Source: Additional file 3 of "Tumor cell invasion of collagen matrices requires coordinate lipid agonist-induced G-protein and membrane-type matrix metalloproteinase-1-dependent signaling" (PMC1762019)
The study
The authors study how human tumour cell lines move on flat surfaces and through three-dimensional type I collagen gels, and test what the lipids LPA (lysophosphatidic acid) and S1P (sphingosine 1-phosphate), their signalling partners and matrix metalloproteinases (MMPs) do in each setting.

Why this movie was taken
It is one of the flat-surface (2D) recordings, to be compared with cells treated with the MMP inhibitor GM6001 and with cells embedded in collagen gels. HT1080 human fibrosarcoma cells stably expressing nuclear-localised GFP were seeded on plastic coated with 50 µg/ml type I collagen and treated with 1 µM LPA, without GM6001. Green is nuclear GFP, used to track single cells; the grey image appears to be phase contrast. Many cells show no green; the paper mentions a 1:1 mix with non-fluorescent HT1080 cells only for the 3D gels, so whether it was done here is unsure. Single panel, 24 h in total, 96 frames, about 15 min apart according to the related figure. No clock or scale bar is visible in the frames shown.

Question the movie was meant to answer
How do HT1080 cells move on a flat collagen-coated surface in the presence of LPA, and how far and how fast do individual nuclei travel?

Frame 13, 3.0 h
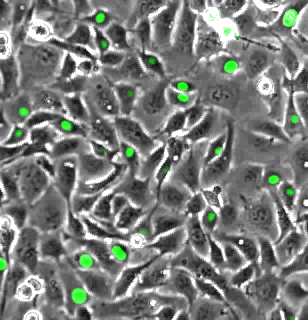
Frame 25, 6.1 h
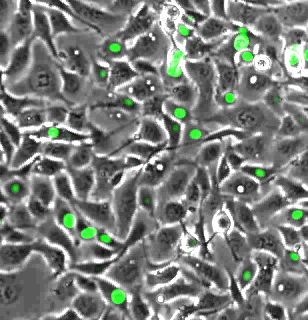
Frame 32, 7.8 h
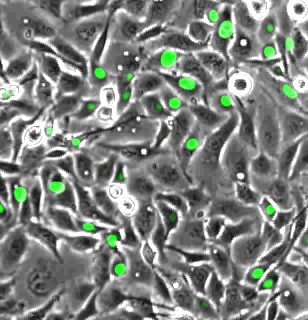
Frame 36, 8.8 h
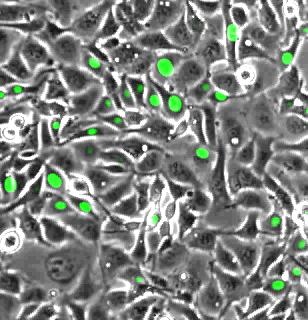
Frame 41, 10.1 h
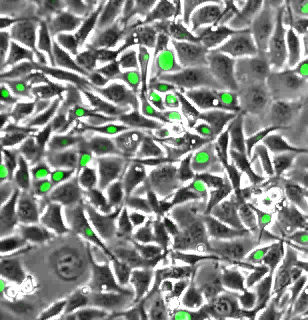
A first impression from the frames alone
Possible series of rapid divisions in one abnormal lineage (about 3 h, 6.6 h and 9.5 h). Seen: the lobed-nucleus cell rounds and gives two GFP bodies by 3.0 h, and one leaves the field. A large phase-bright GFP cell is near the same edge by 4.8 h, is drawn out at 6.1 h, and is replaced by two large nuclei by 6.8 h. One of these appears to be the nucleus that rounds and becomes two bright bodies around 9.3-9.6 h. Inference: if these are one lineage, successive splits only about 3 h apart are too close for a normal cell cycle with full DNA replication. They would suit stepwise, reductive separation of a polyploid or multinucleate genome, or late completion of one abnormal cytokinesis. The link across the field edge is not proven.

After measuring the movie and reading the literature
Giant-nucleus cell divides; rapid series remains unproven
One tumour cell with a giant lobed nucleus rounds up and splits in two, and a cell entering the view 1.5 hours later gives two nuclei, one of which splits again 3 hours after that, but the film cannot show that these are one family or that DNA copying was skipped.

Two tests this claim needs cannot be run: nothing here reports DNA copying, and one daughter is out of view for four frames. What follows is one candidate lineage in one movie.

A fibrosarcoma cell with a giant lobed GFP nucleus does divide. The nucleus covers 346-451 pixels against a tracer median of 64. It rounds at about 2.5 h and is two bright bodies at 3.0 h. They move apart with a thin thread between them. One is lost at the top edge; the other stays rounded for over three hours and leaves at the right.

A rounded GFP cell enters the top edge at 4.5 h, 51 pixels to the side. It slowly lengthens, forms a dumbbell and is two nuclei by 6.6 h. The lower nucleus is then followed in every frame, rounds at 9.3 h and is two smaller nuclei by 9.6 h. So one of two products splits again after 3.0 h. The other does not split over the next 6.8 h of tracking and later rounds up and stays rounded. None of four daughters from two ordinary divisions redivided in the 3.5-5.5 h they could be followed.

Is the edge cell the lost daughter? For it: strongly phase-bright GFP cells enter any edge only twice in the whole film. Against it: the unseen frames, and two nuclei that total 75-109% of the giant nucleus's area or clipped GFP, somewhat more than a half share should show, mainly by the later frame. I put kinship at about even.

Is the 6.6 h event a fresh mitosis? It is slower than both controls, and the lower nucleus does not shrink before splitting again. The simplest reading, about 55%, is that two nuclei already existed and slowly parted, so the 9.6 h split is an ordinary first division. Against this, the cell entered rounded with one green core, and a stalk joined the products, so mitosis is not excluded. A long multipolar mitosis with a late furrow is about 20%, two overlapping cells 12%, serial division without S phase 7%. These causes are untested.

No such nucleus or repeat was noticed in two other movies, only partly inspected. The source passages and Figures 7 and 8 concern motility and do not mention it. The nearest opened paper already reports abnormal divisions in consecutive cycles of HeLa cells; what is new here is only an unproven short interval.

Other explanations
1) One long multipolar mitosis with a late second furrow in the lost sister, followed by an early third split, about 20%. For: both sisters rounded for hours; area steps 451 to about 170 px; rarity of such edge entries. Against: event 3 three hours later stays unexplained; no spindle or chromosome marker; right sister not seen to split.
2) The event-2 GFP was two overlapping cells, about 12%. For: crowded phase, low resolution. Against: one compact core at f20, stalk at f28. Event 3 is then ordinary.
3) Serial reductive divisions without full S phase in one lineage, about 7%. For: continuously tracked 3.0 h between events 2 and 3. Against: gap; 1 of 2 products only; no shrinkage; 0 of 4 control daughters redivide, which shows it is not general but does not test this cell.
4) Ordinary mitosis of an unrelated tracer followed by an early second mitosis, about 4%.
5) Display or splice artefact, about 2%: no repeated frames (frame differences 46-59).

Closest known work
Nearest opened: PMC3382600 (passages). Confined HeLa cells make 3-5 daughters, mitosis is delayed, and a daughter of a three-way division divides three ways again. Same: abnormal division then another in the lineage, long mitosis. Differs: consecutive cell cycles (100 and 1550 min), confinement, HeLa. Left as new here: only an unproven 3 h interval in one HT1080 cell.
PMC6721694 (opened, passages): spontaneous multipolar division in 0.59% of MGC-803 and 1.37% of MCF-7, more after heat through polyploidy. Same: polyploid cells divide. Differs: lines; I found no 3 h repeat in the passages.
PMC9957731 (opened, passages): giant cancer cells with 2-7 h endomitoses about 25-67 h apart. Differs: long intervals.
PMC1664585 (opened, passages): review citing drug-treated HT1080 giant cells that give small cells by nuclear budding. Same line; differs: drug, budding.
PMC10858565 (opened, passages): non-mitotic fission and daughter-number variation seen live; differs: cells, drugs.
PMC2289843, PMC11394378, PMC13325660: title and abstract only.

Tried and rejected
Both sisters splitting in step at f25-27: rejected, the extra nucleus is best explained by a tracer present at f20-24. Large GFP nucleus at right, f47-49 (269 px), as the returning right sister: unseen for about 20 frames, not usable. GFP mass as lineage proof: clipped; my earlier expectation that a half share must give about half the signal was too strict, because clipped signal follows area. My earlier point that phase-bright GFP cells are common is withdrawn: early ones mostly belong to this lineage and strongly bright edge entries are rare. Halo size varied 261-533 px in one cell, not used. Drift correlations weak early (0.11-0.36 at the steps printed), used only qualitatively. Automatic tracking of the A daughters merged and B2 may swap later; only eye-checked spans are used.

